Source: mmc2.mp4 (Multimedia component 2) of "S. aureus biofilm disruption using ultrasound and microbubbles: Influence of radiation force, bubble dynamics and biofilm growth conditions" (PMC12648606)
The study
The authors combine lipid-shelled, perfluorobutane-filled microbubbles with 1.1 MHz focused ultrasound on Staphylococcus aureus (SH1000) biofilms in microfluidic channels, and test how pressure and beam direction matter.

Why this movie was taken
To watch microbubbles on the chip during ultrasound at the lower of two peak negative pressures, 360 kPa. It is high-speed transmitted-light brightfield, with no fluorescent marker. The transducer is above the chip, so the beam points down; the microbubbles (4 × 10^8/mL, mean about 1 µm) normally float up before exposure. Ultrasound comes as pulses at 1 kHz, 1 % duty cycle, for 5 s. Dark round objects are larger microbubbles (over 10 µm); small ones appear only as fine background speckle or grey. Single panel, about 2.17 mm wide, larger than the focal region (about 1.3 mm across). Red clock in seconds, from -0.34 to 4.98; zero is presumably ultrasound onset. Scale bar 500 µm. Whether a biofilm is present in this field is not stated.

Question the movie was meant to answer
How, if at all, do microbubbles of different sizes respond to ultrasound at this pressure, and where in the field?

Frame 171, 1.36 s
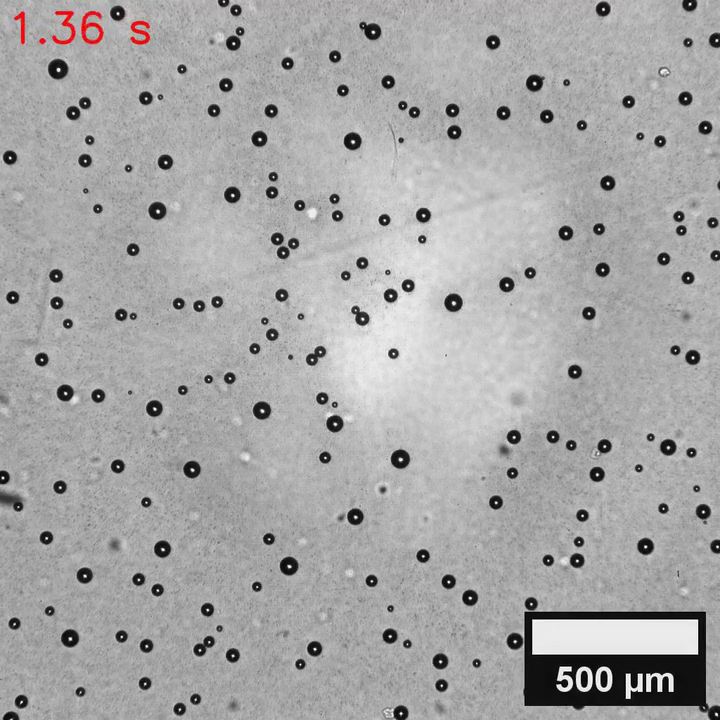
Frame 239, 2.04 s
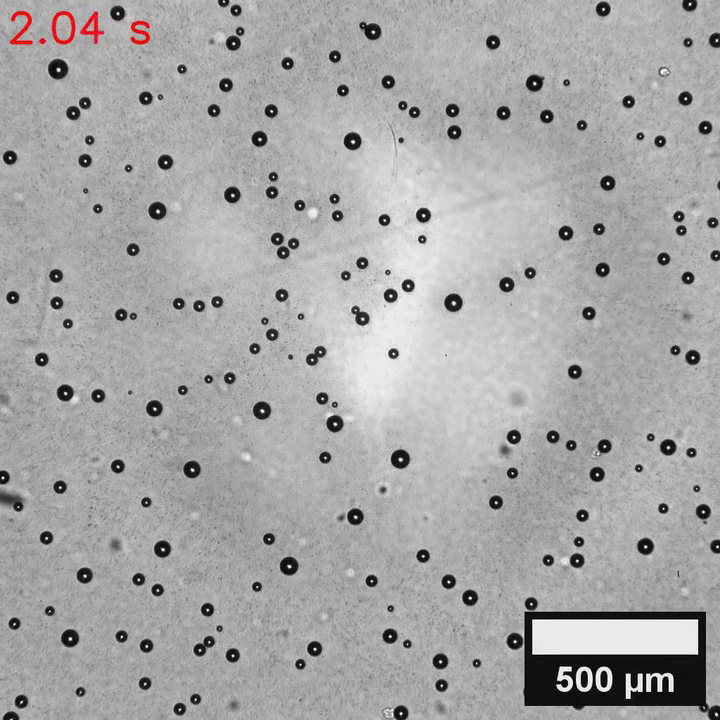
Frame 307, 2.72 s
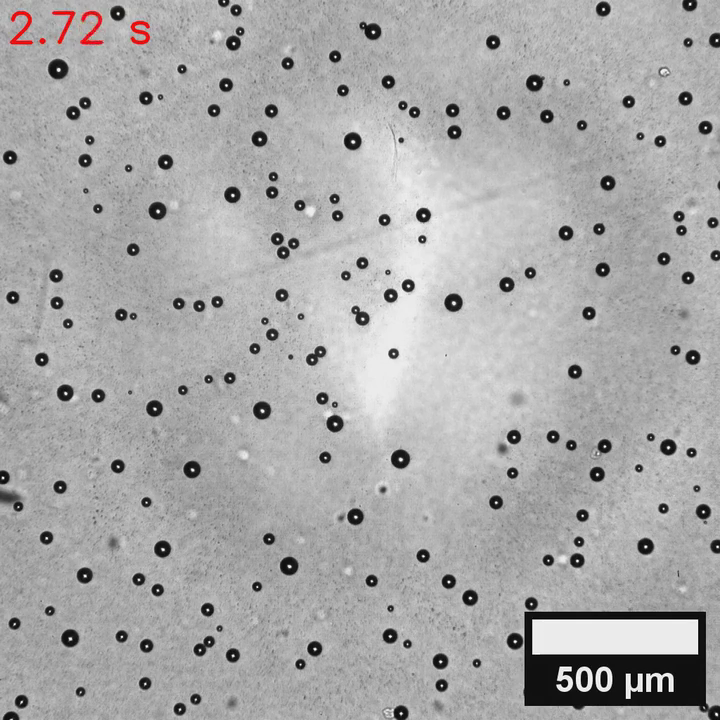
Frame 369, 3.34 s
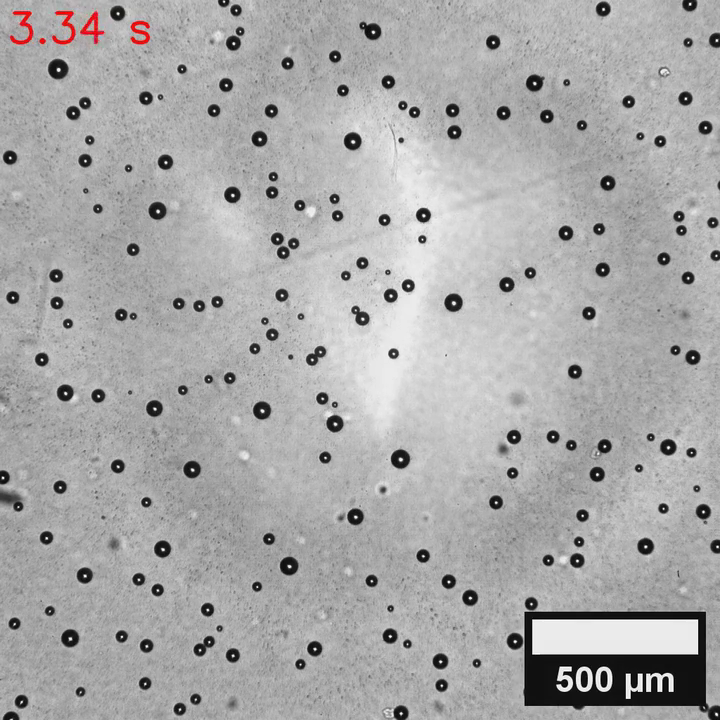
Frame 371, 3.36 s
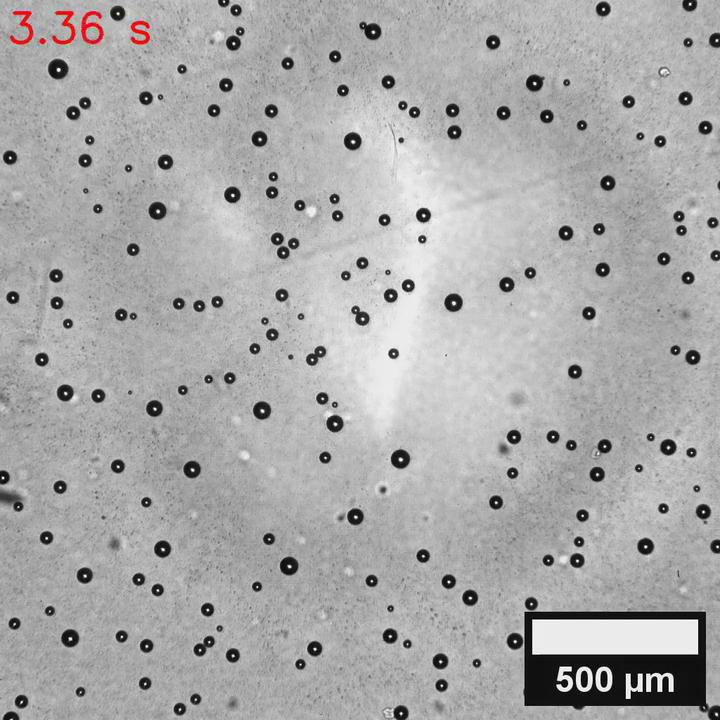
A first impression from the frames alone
Small bubbles gather into visible specks mainly outside the focus, with a delay. Seen: dark specks become noticeable only after about 1.4 s, then grow in number and darkness chiefly at and beyond the rim, and neighbours join late in the movie. The cleared patch shows few. Established: secondary radiation force draws bubbles pulsating in phase together. Inference: aggregation may need a middle pressure, strong enough for attraction but weak enough that bubbles are not pushed out of the plane first. A delayed ring of coarser bubbles around the focus would matter because joined bubbles may approach resonance and respond violently to later pulses. An alternative is that clusters also form in the patch but lie below the focal plane.

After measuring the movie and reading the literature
Microbubbles clump outside the focus, not beside large bubbles
At low ultrasound pressure tiny bubbles vanish from the focus and gather into dark specks outside it, as the paper already says, but close to the large bubbles both changes are weakened, as if each large bubble shelters its neighbours.

What cannot be tested comes first: there is one pressure level, one focal plane and no film without ultrasound, so the proposed middle-pressure rule stays a hypothesis.

When weak ultrasound reaches a layer of floating microbubbles, the fine grain of roughly 1-um bubbles vanishes from the focus at the onset frame. Outside, it coarsens into dark specks that multiply and darken until the film ends. The first reader saw this correctly. Beyond 840 um speck density rises two- to threefold; within 140 um it falls from 216 to 24 per mm2. The rise starts at 0.4-1 s in the outer field and at about 1.9 s at 600-800 um. Focus and position are steady. The specks arise in place: drift is a few um per second and, if anything, inward, and close-ups in mmc3 show fine grain giving way to fewer, darker, irregular specks. Mutual attraction of pulsating bubbles is the natural cause, documented at nearly the same frequency and pulse rate (PMC13264341), but the force was not measured. No outer limit to clustering appears within the field, which counts against a pressure optimum.

This is in the source paper, which states that small bubbles cluster and coalesce at about R_US. My counts place the maximum somewhat outside, at 0.9-1.2 mm. The streaks of biofilm loss marked in Fig. 2 also lie mostly beyond R_US, though total loss at this pressure is near zero.

What I did not find in the paper concerns the large bubbles. In the outer field, specks are scarcer near than far at 71 of 79 large bubbles at the end, against 14 of 28 before ultrasound; no rotation of the pattern out of 69 reproduces this. In the focus the reverse holds early: more grain survives near than far at 22 of 22 large bubbles at 0.3 s, against 16 of 22 before, fading by the end. In mmc3 the gap appears at 5 of 5 outer bubbles with small counts, and early retention at 14 of 16 against 11 of 16 before. mmc4 has one usable bubble, which agrees.

So near a large bubble less happens, whichever change the ultrasound makes. Grain there keeps nearly its starting contrast, and local drift is slightly outward, so swallowing by large bubbles is unlikely. Screening of the sound by bubbles above resonance size would explain both effects, but the fall-off is steeper than the simplest formula and scales poorly with bubble size. The sheltering is a well-counted lead with an untested cause; the specks themselves are already reported.

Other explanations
1. Refocus, drift or compression (under 3 %): large bubbles stay sharp and still; the same detector finds no near-bubble deficit before onset or at 0.3 s.
2. Bubbles swept out of the focus (about 10 %): the places fit; no outward drift and earliest onset farthest out do not.
3. Clusters also form in the focus but below the plane (about 35 %, as an addition): one plane only; the paper says bubbles are forced out of plane. It would cancel 'outside only', not the outside specks.
4. Growth of single bubbles by gas uptake (about 10 %): fits darkening, not the irregular specks.
5. Slow clustering without ultrasound (about 3 %): flat but short baseline.
6. Gap by scavenging into large bubbles (about 10 %): measured drift relative to the nearest large bubble is outward, 0.4-0.9 um/s (0.05 before), and grain remains near them.
7. Gap by repulsion (about 15 %): the drift sign fits, but it gives only 2-4 um in 5 s against a gap of about 45 um.
8. Grain near large bubbles held by attraction to them or by their flow (about 20 %): fits retention in the focus, less well the absence of specks outside.

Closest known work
PMC12648606 (source, passages and figures opened): nearest; same clustering, same place to first order, same reading. Left as new: counts, lag by radius, and the near-large-bubble effects.
PMC13264341 (opened, passages): lipid bubbles in a channel at 1.125 MHz, 1 kHz repetition, about 0.15 MPa; clustering and coalescence by secondary Bjerknes force against drag. Same mechanism; differs in flow, a 63x field, and no map across a focus.
PMC6187510 (opened, passages): polymer-shelled bubbles, 164 kHz standing wave, doublets and aggregates, threshold pressure. Same force, different field.
PMC10826304 and PMC9730221 (not opened, abstract openings only): models of bubble pairs, attraction and repulsion.
Searches for a peripheral ring, an exclusion zone and small bubbles beside a large one gave no match; bubble acoustics outside open PubMed Central was not searchable.

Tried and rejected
Single-speck linking gave no output; patch correlation replaced it. A closed ring and outward transport were looked for and not found. mmc3 timing was rejected: its clock runs to 0.42 s, restarts at -0.17 s and jumps from 0.19 to 2.18 s. The cell-wise permutation treats specks as independent, so the large-bubble claim now rests on per-bubble counts and a rotation null. Scavenging as the main cause was tested by drift and not supported. Clear scaling of the gap with bubble radius was looked for and not found above 12 um. A first mmc3 gap test was weak; per-bubble counts were used instead. At higher pressure the test is unreliable, because the large bubbles move.

